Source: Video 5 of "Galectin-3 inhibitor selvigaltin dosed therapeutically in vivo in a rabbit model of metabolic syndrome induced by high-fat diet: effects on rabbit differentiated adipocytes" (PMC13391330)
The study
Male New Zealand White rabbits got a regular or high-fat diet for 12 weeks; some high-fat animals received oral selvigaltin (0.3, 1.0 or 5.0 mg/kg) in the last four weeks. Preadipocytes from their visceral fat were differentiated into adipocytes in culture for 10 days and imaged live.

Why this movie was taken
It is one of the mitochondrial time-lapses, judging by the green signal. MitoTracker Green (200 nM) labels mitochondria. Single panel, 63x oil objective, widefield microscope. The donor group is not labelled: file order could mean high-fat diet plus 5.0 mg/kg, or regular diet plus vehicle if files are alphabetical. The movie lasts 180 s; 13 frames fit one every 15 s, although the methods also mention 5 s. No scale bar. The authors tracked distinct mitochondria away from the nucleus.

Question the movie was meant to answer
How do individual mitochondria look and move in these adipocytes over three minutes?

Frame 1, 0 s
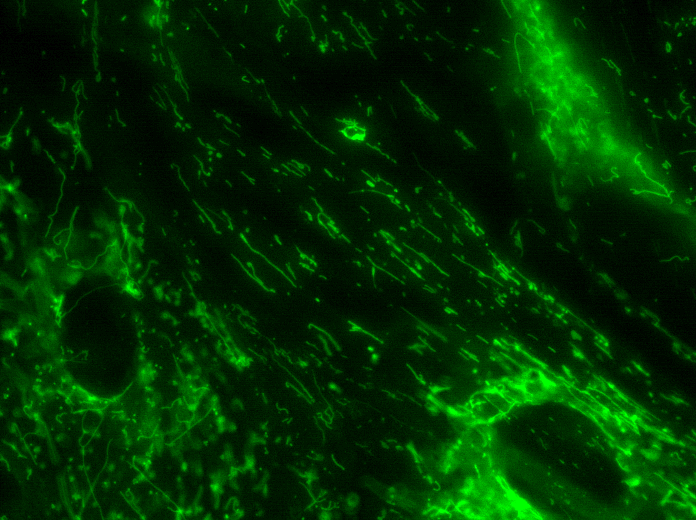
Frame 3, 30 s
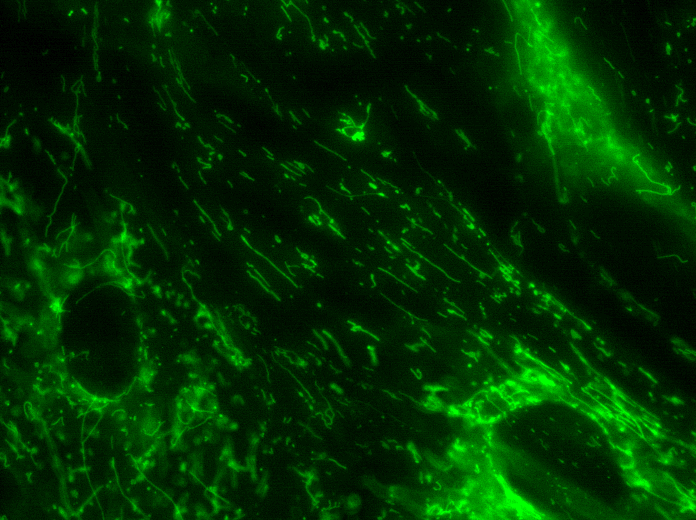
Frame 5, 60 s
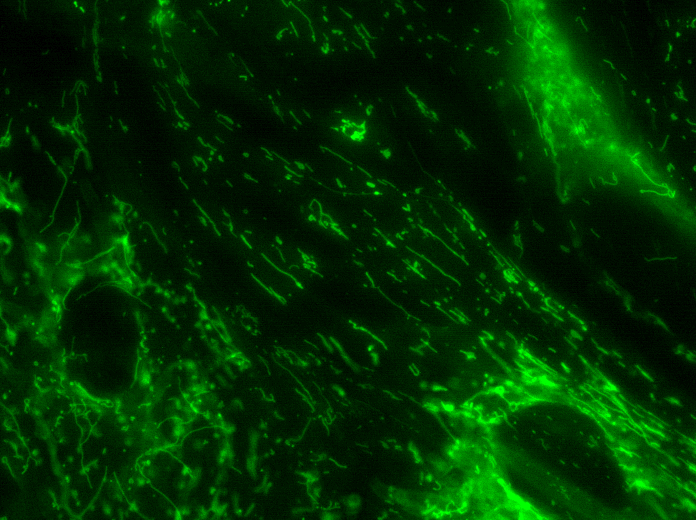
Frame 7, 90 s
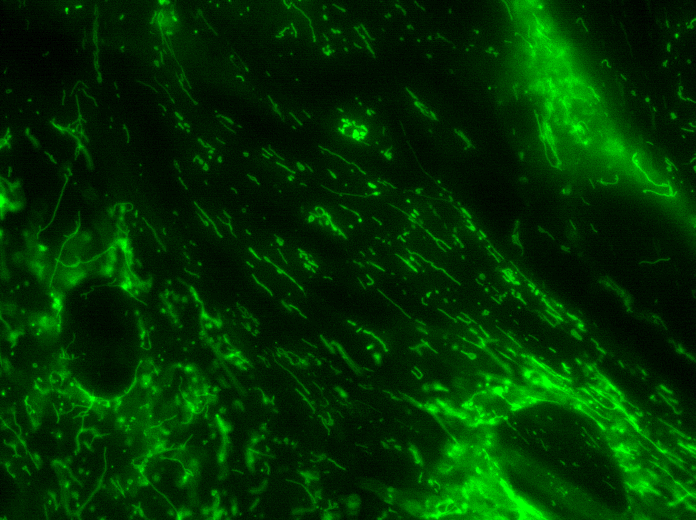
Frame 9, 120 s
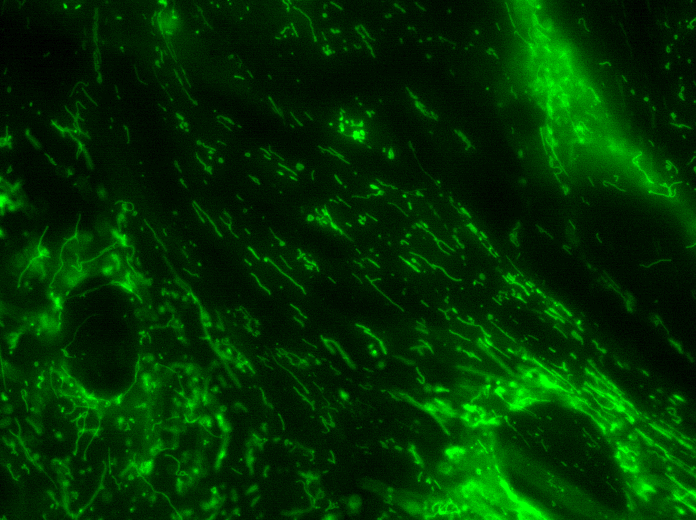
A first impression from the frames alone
One isolated mitochondrial tangle loses its bridge, beads and scatters while nearby mitochondria stay as rods. The frames show a bright compact ring or tangle at 0 s and a thin arm to a small neighbouring mitochondrion at 15-45 s. The arm is lost by 60 s. The tangle looks beaded at 75-105 s and becomes separate dots from about 120 s, which drift apart through 180 s. Rods around it stay sharp and do not fragment. Established knowledge: coordinated Drp1/ER-driven fission, osmotic or calcium-driven pearling, and light damage can all bead a mitochondrion. Inference: the order of bridge loss, beading and dispersal, confined to one cluster, suggests a local change in that mitochondrion or in a structure holding the pieces together, such as a lysosome, a small droplet or the ER. Dispersal after beading also suggests that something gathering the pieces let go, which fission alone would not require.

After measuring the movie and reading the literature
A mitochondrial tangle breaks partly into beads
Over three minutes, part of one bright knot of mitochondria in a rabbit fat cell breaks into small beads that move a short way apart, while the brightest part of the knot stays put and thin tubes still grow from it.

Mitochondria constantly divide, join, extend thin tubes and move. The question is whether one compact knot did something beyond that. The first reader saw it lose a bridge, bead and scatter, and suggested that something holding it together had let go.

What cannot be tested comes first. There is no z-stack, no label for actin, Drp1, ER, droplets or lysosomes, and no lower light dose. Cause and true scission are therefore open, and everything below concerns 1 knot in 1 movie.

The break-up is visible but partial. At 0 s there is a ring with a very bright lower clump and several branches. Its upper and left arc turns lumpy by 75-105 s and is in beads from 120 s. Pieces rise from about 6 to 10 and the round fraction from 0.10 to 0.44. Local-contrast thresholds agree. Plain intensity thresholds agree only partly, and blob counts are flat after 105 s. Drift and focus are steady.

Three details change the reading. The bridge is absent at 0 s, present at 15-45 s and gone by 60 s, and another tubule grows from the same node later, so it is a passing tubule. The bright base stays in place and overall spread changes little. A nearby rod has apparently become a blob by 15 s, so the surroundings are not inert, although field-average length barely changes.

Nor is the event outstanding. Its count rise is among the top 3 of 59 windows in this movie, and 5 of 277 windows over five movies rise as much. That measure is imperfect: the top window is passing traffic, and it does not flag a Video2 knot that by eye breaks up stepwise. That Video2 knot sits in a field that shortens as a whole. Tangles in Videos 3 and 4 mostly persist.

Ordinary separation with tubulation and short movement fits best, about 60%. The nearest opened paper describes actin assembling on a group of mitochondria, which then fragments over about 4 min while others stay tubular; applying it here is inference. Pearling remains possible, as does light damage, since this is the densest-staining peripheral window, although density does not predict fragmentation and MitoTracker Green gave no such beads in fibroblasts. Turning out of plane is open. A released tether is not needed.

The paper reports group lengths and speeds, not single events. This is one unlabelled example resembling a known process.

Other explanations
1. Pearling followed by scission, about 15%. For: lumpy arc at 75-105 s before separation. Against: no regular spacing measured and no reversal seen; the review says morphology alone is insufficient and pearling-to-scission continuity is not established.
2. Light or dye damage, about 12%. For: the densest-staining peripheral window in this movie; the authors invoke phototoxic stress for the high-fat vehicle group; no dark or low-dose control exists. Against: field length barely falls; initial density does not predict fragmentation (59 windows, rho 0.08, p 0.57); a fibroblast study saw no pearl-necklace with MitoTracker Green (different cells and exposure).
3. Unwinding or turning out of plane, or several mitochondria already separate at 0 s, about 10%. For: single-plane widefield, saturated clump, largest-piece fraction fluctuating before beading. Against: neighbours stay sharp and gaps open along a bright arc.
4. A tether (droplet, lysosome, ER) letting go, about 3%. For: some pieces move apart. Against: the base stays and the spread is small; no label for any tether.

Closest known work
NEAREST: PMC5056443 (opened at passages): actin assembles on a mitochondrial subpopulation, which constricts and fragments locally over about 4 min while actin-negative mitochondria stay tubular. Same: local, minutes, neighbours spared. Differs: HeLa, COS-7 and other cells with actin labelled, about 20% of mitochondria, then re-fusion. Left as new: only that one compact knot in a rabbit adipocyte culture does something similar-looking, unlabelled.
PMC11076292 (opened at passages): interphase actin wave, tubulation and DRP1-dependent fission; comet-tail motility in metaphase or nocodazole. Labelled actin; not adipocytes.
PMC11853634 (opened at passages): light-induced pearl-necklace mitochondria in fibroblasts; not with MitoTracker Green.
PMC13627768 (opened at passages): pearling review; its continuity and periodicity criteria are not met or not measurable here.
PMC7478960 (abstract only): dynamic tubulation at ER contacts, a possible counterpart of the transient arm.
PMC13373242 (abstract only): mitochondria detach from droplets in brown adipocytes; no droplet label here.

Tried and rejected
Drift, defocus and gain steps as causes: too small or too late. Field-wide fragmentation: not seen here, and the same measure finds shortening in Video2, although rising background there may contribute. Staining density as predictor: no correlation. Piece count as a specific detector of break-up: rejected; the top window is passing traffic, and the Video2 knot seen by eye is not in that movie's top three. Total dye loss: not measurable, saturation. Two searches for isolated tangle break-up and adipocyte dynamics gave no closer match.

